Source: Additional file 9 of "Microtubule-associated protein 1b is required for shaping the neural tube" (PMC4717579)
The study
The authors use microtubule drugs, morpholinos and a truncated Map1b to test whether microtubules and Map1b act in neural convergence, the movement of neural cells towards the dorsal midline, in zebrafish embryos.

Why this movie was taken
It shows live cells in an embryo injected with map1b MO1 (10 ng), a splice-blocking morpholino; Additional file 8 is the uninjected control. Membrane-targeted GFP (mGFP, shown in grey) is expressed mosaically, so only some cells are outlined. Single-panel confocal time-lapse, dorsal view, anterior to the top, from about the 2–3 to the 6–7 somite stage. The caption gives 1 min intervals; the printed clock runs from 0 to 92 min, although the file has 152 frames, so the exact spacing is unsure. An asterisk in the last frame probably marks a followed cell. No scale bar or midline is marked in the two frames seen.

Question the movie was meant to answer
How do the shape, position and membrane protrusions of labelled neural cells behave over time in a map1b morpholino embryo, compared with a control?

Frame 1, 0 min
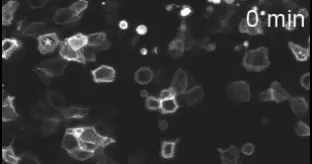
The neural plate is at the 2–3 somite stage, when its cells normally converge on the dorsal midline to build the solid neural keel that later opens into a tube. In zebrafish, converging neural plate cells send dynamic actin-rich protrusions predominantly toward the midline (PMC12509490). Microtubules probably support that polarity, and Map1b, which binds and stabilises microtubules and can also bind actin, is a candidate regulator. Here a splice-blocking morpholino should lower Map1b, and mosaic mGFP outlines single cells against unlabelled neighbours, so the film can test whether they still elongate, protrude and move medially.

At the start, most labelled cells are compact. The asterisked cell is a polygon about as wide as it is long, with no obvious leading process, and several others are polygonal or nearly round. Protrusive activity is not absent: a cell at the edge of a posterior cluster tapers to a point, and a few others bear short spikes, without a clear shared direction.

This is not yet a defect, because many cells in the uninjected control are also compact polygons when its film starts. An optical section across a tall cell would look polygonal too, and some round cells may be preparing to divide. The small bright spheres anteriorly are probably cell fragments, and similar ones lie beside neural cells in an uninjected embryo. Whether convergence is impaired needs later frames.

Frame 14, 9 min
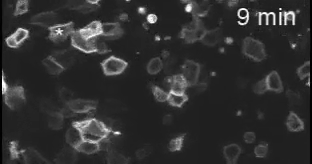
The neural plate cells are still converging despite the morpholino, at least over this short interval. Cells on the left and right shift toward each other, narrowing the space between the flanks, so the midline probably lies right of centre. All of them, and the cell fragments too, also drift anteriorly, which points to tissue movement or embryo drift rather than crawling. Cells within the left group barely change spacing, so they appear to be carried as a sheet, and this motion alone does not prove active migration.

Individual cells stay short and change neighbours little. The pentagonal cell puts out a thin spike on its lateral side at about 3 min, loses it within a few minutes, and then sharpens its medial corner. The posterior cluster's medial process persists, thinning to a bright tip. The asterisked cell becomes somewhat wider mediolaterally. Protrusions therefore form, probably by actin assembly, but are short or poorly oriented. Lower Map1b could leave them unsupported by microtubules; the control must decide.

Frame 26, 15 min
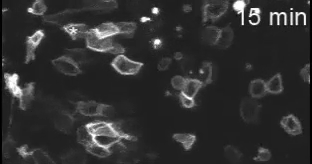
Neural convergence continues, and some cells now look more polarised than before. The left flank, including the asterisked cell, moves medially almost as a block while lateral cells on the right barely move, so the gap between the flanks narrows again. The anterior drift has largely stopped, making convergence easier to separate from embryo movement, though passive carriage by surrounding tissue is still possible.

The pentagonal cell draws its medial corner into a point by 11–12 min and becomes longer mediolaterally, with a concave anterior side. The posterior cluster keeps its medial process, which frays into a broader end, so some medial polarity persists. Other cells do not share it: the most lateral left cell extends a broad posterior process from about 12 min, with brief spikes elsewhere, and a neighbour behind it sends out a ruffled anteromedial projection. Actin-driven extension thus seems intact but inconsistently oriented. The uninjected control also shows short spikes and processes in several directions at these times, and nothing here reports microtubules, so this scatter cannot be put down to lost Map1b. The lens-shaped outline appearing near the asterisked cell may partly reflect a change in optical section.

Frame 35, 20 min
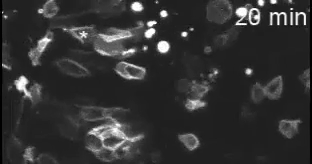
The left neural plate keeps converging, with the asterisked cell, its lateral neighbours and the lens-shaped cell again shifting medially together while most right-hand cells hardly move. Medial cells advance less than lateral ones, so the left flank is now compressed mediolaterally rather than carried purely as a block. Several fluorescent spheres sharpen anteriorly as other cells fade, so the tissue has also moved through the focal plane.

Polarity is not stable. The pentagonal cell blunts its medial point and shows brief lateral spikes. An internal membrane appears in it from about 18 min; without prior rounding, this is more likely an overlapping cell or tilted membrane than division. Its anterior neighbour brightens at its medial tip and sends out a faint process, leaving a separate spot by 20 min. The posterior cluster keeps its medial process, and the cell just anterior to it lengthens medially, whereas a far-right cell forms a lateral spike. Map1b loss may therefore weaken the persistence of protrusions more than their initiation, but the control is needed.

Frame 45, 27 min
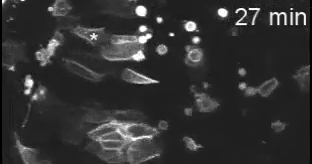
Convergence continues, and the left neural plate cells now show clearer mediolateral polarity. The asterisked cell and its left-flank neighbours again shift medially; a few right-hand cells now approach the midline too. Some medial cells nearly reach fragments that had lain ahead of them and moved little, so the movement is not simply whole-embryo drift.

The pentagonal cell loses its internal membrane by about 23 min without separating into two cells, supporting overlap or membrane tilt over division. It then tapers steadily into a teardrop, its medial tip advancing faster than its rear until it forms a sharp point. This sustained extension probably combines actin-driven protrusion with cell elongation, and weakens my suggestion that protrusions generally lack persistence. In the posterior cluster, cell outlines broaden medially where the process had been, although newly visible membranes there and shrinking profiles on the right suggest a changing optical section. Reduced Map1b evidently still permits polarisation in some cells, though knockdown may be incomplete.

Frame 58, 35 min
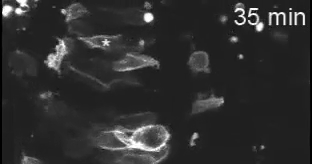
Left-flank cells keep converging and now make broader, more active medial protrusions. Once the fragments at its tip fade, the large cell beside the asterisked one spreads a ruffled medial front with fine spikes by about 31-32 min, then narrows into a tapered leading end that has moved closer to the midline. This looks like actin-driven protrusion followed by body elongation, strong evidence that this cell can polarise medially. The asterisked cell also becomes slimmer and longer mediolaterally.

The teardrop cell shrinks to a thin process and almost vanishes. Because the lens-shaped cell becomes a line and many spheres fade too, changing focal depth is more likely than retraction.

In the posterior cluster, the medial cell rounds up with a bright contour, possibly before mitosis, though no division is visible and a new section could contribute. Closer to the midline, an irregular cell elongates mediolaterally and draws out a brighter, pointed end from about 28 min. It lies a little to the left of the zone where left- and right-hand movements meet, so that point probably faces the midline, as in its left-flank neighbours. Medial orientation is therefore shared by several cells despite the morpholino.

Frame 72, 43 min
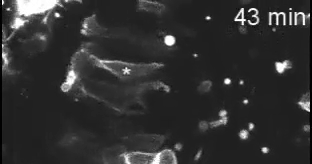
The asterisked cell becomes strongly polarised toward the midline. Its medial end reaches out from about 38 min as a faint sheet that sharpens into a slender tip, and by 43 min the cell is about two-thirds longer. Some of that length may have risen into focus, but the oriented taper suggests actin-driven extension with body elongation, so poor polarity is not its lasting state. The cell beside it keeps its ruffled medial tip while its body fades from the section.

The left flank still closes on the right-hand cells. The tissue and fragments now drift posteriorly together, and the large sphere just ahead of the asterisked cell's tip, within the left flank, moves medially about as far as the cell, so carriage contributes.

The rounded posterior cell very probably divides. It lengthens mediolaterally, a notch dents its anterior contour at about 40 min, and a bright membrane then separates a lateral from a medial compartment and persists. Its lateral neighbour stays outside its own curved membrane throughout, so it forms neither compartment. Cytokinesis therefore seems to go ahead despite the morpholino, although the posterior part of the cell lies outside the field. Laterally, a bright, ruffled cell compacts and shows bleb-like bulges. Right-hand profiles shrink as spheres appear there, probably because of a focal change.

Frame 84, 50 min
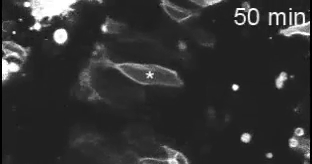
The asterisked cell now moves as a unit, its rear following the front. From about 46 min the slender medial tip fills out into a blunt front, and by 50 min the body is a broader spindle tapering into a thin lateral tail. Both ends advance by similar amounts, so length changes little. The front probably broadens by actin assembly while the rear is drawn in, perhaps by myosin contraction, though focal change could contribute.

The left flank moves medially with it, but a small sphere close to the midline moves only about a third as far, so the embryo's drift cannot explain all of this; pushing by lateral tissue still could.

At the flank's lateral edge, a rounded sac balloons outward at 45 min, collapses into small rings by 46, then another bulge spreads and shrinks. This fast cycling fits blebbing, where pressure lifts membrane off the cortex, rather than directed protrusion. It may be stress or cell damage; a Map1b link is unproven. The medial of the two posterior compartments becomes angular and puts out an anterior point, as a new daughter cell might when it spreads again.

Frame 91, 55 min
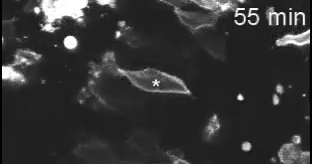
The asterisked cell keeps its mediolateral polarity but remodels its front. The blunt medial end narrows to a point by about 53–54 min, then bears a fine spike, probably an actin-based protrusion. The lateral tail shortens, while body length hardly changes. The cell advances only slightly farther medially than the midline sphere, whereas lateral cells and the large lateral sphere move faster, so this step looks more like carriage or compression from the flank than independent migration. Some right-hand cells and fragments also approach the midline, so convergence is two-sided, on top of a shared posterior drift.

Behind its tail, the neighbouring membrane breaks into bright beads, perhaps ruffles, small blebs or vesicles. The far-lateral cells now show no new large sac; one tapers medially, suggesting that the earlier ballooning was transient. A textured profile appears near the midline at 51 min and grows, while others enlarge anteriorly and on the right as the posterior cell leaves view; changing focus could explain these without new protrusion or division.

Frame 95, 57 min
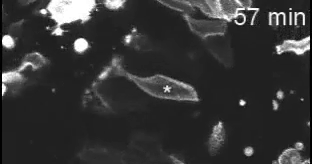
The left neural plate is still converging, and the asterisked cell now clearly gains on the midline: it moves medially about four times as far as the midline sphere. The large lateral sphere travels just as far, and another enters from the flank's lateral edge, so carriage by the moving flank explains the step at least as well as crawling. Right-hand fragments mostly share only the posterior drift.

The asterisked cell loses its fine medial spike and its front becomes steeper, keeping a short posteromedial point. Its rear draws out into a longer, thinner tail joined visually to the neighbour's membrane, whose beads merge into a more continuous line. The tail may be held by adhesion as the body advances, and the beads were probably transient ruffles.

Far laterally, the bright cell's medial taper blunts and dims, while the ruffled profile beside it becomes a smoother hood on a bright neck. This slower change suggests a remodelling protrusion or large bleb, though focus may contribute. Protrusions thus keep turning over while mediolateral polarity persists.

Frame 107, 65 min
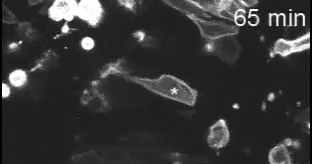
The neural plate is now converging from both sides: the large lateral sphere and the far-left cells move medially, while the midline sphere and right-hand cells and fragments shift toward them. The asterisked cell's front, however, stalls. It loses its posteromedial point by about 60–61 min and becomes blunt with tiny spikes, while the cell's bulk shifts forward and its rear thins into a longer tail, still joined to the neighbouring membrane. Cytoplasm is probably being squeezed forward by rear contraction against an adhesive tail, though compression by the flanks could do the same. Polarity therefore persists without net front advance.

Far laterally, the hooded process becomes angular and spiky by 61 min on a thin neck, then frays and fades as its bright base rounds up. This corrects my bleb reading: it was more likely an actin-rich ruffling protrusion. Anterolaterally, a single very bright rounded mass is notched and becomes two adjoining bodies by about 63 min, possibly by division, though it is saturated and cut by the field edge. A right-hand cell meanwhile flares its medial end. The textured midline profile becomes a hollow outline, supporting a shift in optical section.

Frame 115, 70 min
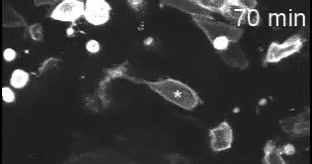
The left neural plate cells keep moving toward the midline, and the asterisked cell's front moves forward again slightly after its stall. The neighbouring membrane behind it and the sphere anterolateral to it shift about as far, so this step again fits carriage by the flank. What changes is shape: the angular front rounds by 69-70 min with a tiny medial spike, while the rear shoulder slims into a thin tail still joined to the neighbour. Cytoplasm is probably gathering into a compact body as the rear contracts against that attachment, so mediolateral polarity persists without a large leading protrusion.

Across the midline, the bright right-hand cell moves medially as its lateral end comes into view, showing that convergence remains two-sided. The posterior midline cell trades its teardrop outline for a cornered one, with no division.

Far laterally, the bright base briefly bulges and points anteriorly around 67 min, then rounds again, so it is probably a live, contractile cell rather than an inert sphere. Its frayed process becomes a curved fringe as the neck fades.

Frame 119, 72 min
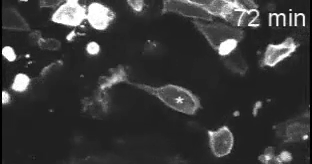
The asterisked cell keeps its mediolateral polarity, but its front stalls again while its rear is drawn in. The medial end gains almost nothing, yet the rear shoulder moves medially, leaving a shorter oval body on a longer, thinner tail still joined to the neighbouring membrane. This supports rear contraction against an adhesive tether, though compression remains possible. The cell and the posterior midline cell shift posteriorly by similar amounts, so that movement is probably tissue or embryo drift.

Convergence continues on the right, where the bright cell moves medially. The midline cell rounds posteriorly but keeps an anterolateral horn.

Far laterally, a small ring-shaped cell steadily extends a smooth, rounded lobe medially, perhaps a bleb-like protrusion or a process entering focus. The bright base shrinks, then enlarges by 71–72 min, as a thin strand again links it to the fringe. The neck I described as fading was therefore probably out of the section rather than lost. Medially directed protrusion evidently still occurs despite the morpholino.

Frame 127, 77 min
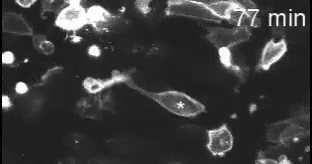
The asterisked cell renews its medial polarity: its blunt front sharpens into a short point, mostly after 75 min, and gains slightly on the midline while its rear shoulder stays almost in place. The body becomes a symmetrical spindle, so this step is front extension, probably actin-driven, rather than further rear retraction.

Its lateral attachment also changes. The ruffled membrane behind the tail condenses into a smooth bar by about 75 min, extends laterally, then abruptly swells into a hollow bulb at 77 min. That speed suggests a bleb or large ruffle closing. Tail and bar now look like one process, so the "neighbouring membrane" could be this cell's own lateral end, making it bipolar.

Far laterally, the ring-shaped cell's medial lobe retracts by 74 min, a transient protrusion. The bright right-hand cell shifts medially but turns its long axis more anteroposterior, with a notched anterior end. The posterior midline cell becomes angular with small bumps. Orientation thus still varies between cells, without proving a Map1b effect.

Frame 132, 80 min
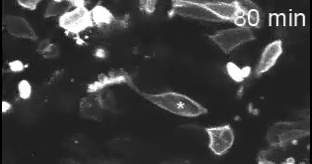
The asterisked cell stays polarised along the mediolateral axis but barely advances. Its medial tip becomes slightly finer, while the body tapers farther back and thickens the start of the tail, partly undoing the earlier rear retraction. The junction between tail and bar stays nearly fixed, so cytoplasm is probably redistributed within an anchored cell.

The bar's lateral end is blebbing: its hollow bulb collapses by 78 min, reforms and collapses again within about a minute, then several small bulges rise along the anterior edge by 80 min. This favours pressure-driven blebs over a closing ruffle, and is probably cortical contractility, though stress is possible.

Lateral spheres and the far-lateral bright cell move medially more than the asterisked cell, so the flank shortens. Across the midline, the right-hand cell also moves medially, losing its notch to become an oblique spindle. Near it, a very bright body shifts posteriorly into its own process and becomes two-lobed; no division is established. The posterior midline cell trades its bumps for sharp corners, so remodelling remains variable but active.

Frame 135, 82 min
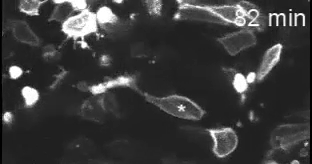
The asterisked cell holds its mediolateral axis but now shortens. The bar behind its tail moves medially while the medial tip blunts and gains no ground, so the fine point gained at 80 min was transient. Rear contraction or carriage by the flank could push the bar against a stalled front. The posterior shift is shared by most cells and is probably drift.

Blebbing persists. The bulges along the bar's anterior edge subside, while a hollow sac at its lateral end appears, vanishes and gives way to a dim new one by 82 min, supporting cycles of pressure and cortical retraction.

Far laterally, the bright cell grows several thin posterior spikes, one reaching toward a dim rounded neighbour. These are probably actin-based filopodia, so initiation is intact but not medially directed. A branched, spiky profile nearby sharpens, perhaps entering focus. The posterior midline cell rounds medially and keeps a lateral horn. The two-lobed body now appears as two pieces, more suggestive of fragmentation than mitosis, though a focal change could also separate them.

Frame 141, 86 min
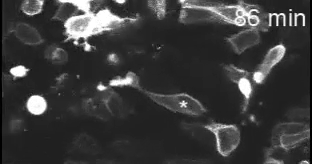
The asterisked cell keeps its mediolateral axis and continues to shorten from its lateral side. Its medial front sharpens to a point but gains almost no ground, while the bar moves medially and thins. The bar's lateral end pinches down to a bright bead and its medial end swells into a dim knob feeding a smoother, thicker tail. Contents are probably being drawn toward the body by rear contraction, although focal change or flank carriage could contribute. The dim sac is gone by 83 min.

Anterolaterally, the bright pair of cells builds a long, tapered medial process between 83 and 86 min, probably actin-driven, so protrusion there is not restricted to the posterior spikes, which shorten and bead. A far-lateral irregular body becomes a smooth sphere by 84 min; mitotic rounding or dying-cell rounding is possible, but no division is seen.

Across the midline, the smaller bright piece now sits on the right-hand cell's posterior end and separates from the larger one, so my fragmentation reading is weakened. The posterior midline cell's lateral horn broadens into a sheet.

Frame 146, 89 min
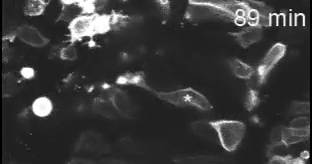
The asterisked cell advances again, now as a unit: its medial tip, tail and bar all move medially by similar amounts, so the shortening pauses. The posterior midline cell and the large lateral sphere move about as far, so carriage within the converging flank explains the step better than crawling. Medial cells also shift anteriorly while far-lateral ones do not, suggesting slight tissue shear or rotation. At the bar's lateral end, beads line up by 89 min, probably membrane remnants left as this end is drawn in.

Protrusions keep turning over. The anterolateral bright pair's long medial process shortens and frays, while a posterior filopodium lengthens toward its dim rounded neighbour and may touch it. The large sphere briefly bulges at 88 min, so it is probably a blebbing cell, and the smaller bright body loses its spike and rounds.

Across the midline, the small bright piece merges into the right-hand cell's tapered posterior end, so it was probably part of that cell. The larger body dims and spreads abruptly by 88 min, through focal change or breakdown.

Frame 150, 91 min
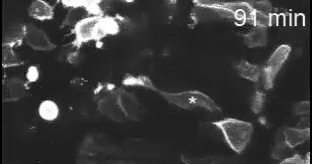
The neural plate shows little net convergence over this short interval: most labelled cells, including those across the midline, shift in the same direction by similar amounts. That is probably embryo drift, which moves left-hand cells toward the midline and right-hand cells away from it. The asterisked cell's medial tip still gains slightly on the right-hand cells as its front draws into a longer, fainter taper. Its bar and tail mostly share the drift, so the cell lengthens a little, probably by actin-driven extension, though a tilted tip changing focus could contribute.

The posterior midline cell keeps its lateral horn, which lags as the body shifts, leaving a broader triangle with a sharper posterior corner, as if the horn were anchored.

Anterolaterally, the bright pair retracts its long medial process and its medial cell rounds by 91 min, so that protrusion was transient. A thin posterior strand now appears to meet the dim neighbour, supporting contact. The smaller bright body, angular until 90–91 min, becomes oval with a beaded posterior process, so it is probably alive. A frayed patch nearby breaks into specks, through fragmentation or focal change.

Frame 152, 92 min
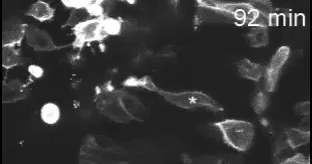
The neural plate shows little net convergence in this last minute, but its cells keep remodelling. The asterisked cell stays mediolaterally polarised: its front narrows into a finer taper ending in a small bright bead, while the bar and tail hardly move. This suggests minor actin-driven extension, although drift or focus could account for so small a gain. The posterior midline cell loses its sharp posterior corner and rounds, keeping its lateral horn.

Far laterally, a thin strand bridges a dim tapered cell and the bright pair within a minute and persists, probably through protrusive contact or by rising into focus. The smaller bright body turns and shifts anteromedially, trailing beads that resemble a retraction fibre, which suggests that it is still alive and motile.

Overall, cells with presumably reduced Map1b can elongate, protrude medially and converge, but many of their protrusions are brief or variably oriented. Cells in the uninjected control likewise start compact, bear short, variously directed spikes and become slim mediolaterally, so with one embryo of each kind and no measure of knockdown, the film cannot attribute that variability to Map1b loss.

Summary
During neural convergence, neural plate cells elongate mediolaterally, extend protrusions and move toward the dorsal midline to build the neural keel. Microtubules and Map1b may stabilise that polarity. In this morpholino-injected embryo, most labelled cells began compact and without a shared polarity (0 min), as many do in the uninjected control. The left flank then moved medially, narrowing the gap to right-hand cells, some of which later approached as well. The asterisked cell became an elongated wedge by 35 min, extended a slender medial tip at 38–43 min, and moved as a spindle by 50 min. A rounded cell posterior to it very probably divided at about 40 min. Most of the asterisked cell's medial displacement came before about 65 min. Afterwards its front alternated between stalls and small extensions while its body remained joined to a long lateral tail and a bright, intermittently blebbing bar (77–83 min). By 92 min it was still mediolaterally elongated, with a fine medial taper. Similar movement of neighbours and spheres suggests that flank carriage and embryo drift contributed alongside actin-driven protrusion and probable rear contraction.

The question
The movie answers this partly. At least some cells in a map1b MO1 embryo elongate mediolaterally, protrude medially and move toward the midline: the asterisked cell is polygonal at 0 min, wedge-shaped at 35 min and a tailed spindle from 65 to 92 min, and several neighbours, including an irregular cell near the midline at 28–35 min, point medially too. Others differ: a lateral cell extends a posterior process at 12 min, a right-hand cell lies obliquely at 80 min, and many protrusions last only minutes. Compared with Additional file 8, no gross defect stands out. Control cells also start compact; the control's marked cell is about 3.5 times as long as wide by 61 min, much like the asterisked cell's body at 50 min; and over the first 61 min the flanks approach each other only about an eighth less in the morpholino film, if the scales match. In the nocodazole film most cells in view stay compact or round. The marked control cell keeps a shorter lateral end, without the long tail seen here. One embryo of each kind, few cells, no knockdown measure, focal changes and uncertain scale and frame spacing leave any subtler defect open.

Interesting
1. The asterisked cell keeps a thin lateral tail ending in a bright bar (65–92 min), which the marked control cell lacks by 61 min. If both belong to this cell, it is bipolar and may be slowed by adhesion or poor rear release. The tail is clear; ownership and restraint are uncertain. Three-dimensional single-cell labelling and laser cutting of the tail would test this.

2. The bar's lateral end forms and loses hollow sacs within about a minute (77–83 min), and the same flank edge ballooned at 45–47 min. This probably reflects blebbing from cortical contractility. Neurons lacking MAP1B have raised RhoA activity (PMC3531375), and microtubule disassembly releases the RhoA activator GEF-H1 (PMC7399486), but stress is as likely. I noticed no such sacs in sampled control frames, though brief ones could be missed. I am fairly confident of blebbing, not its cause. Myosin and membrane imaging, ROCK inhibition, and Map1b-rescued embryos could distinguish these.

3. Far-lateral bright cells extend thin posterior spikes (82 min), and a strand bridges one of them to a dim cell at 92 min. These could be exploratory filopodia or retraction fibres from separating cells; contact is only moderately certain. Fast z-stacks with two membrane colours and an actin reporter would tell.

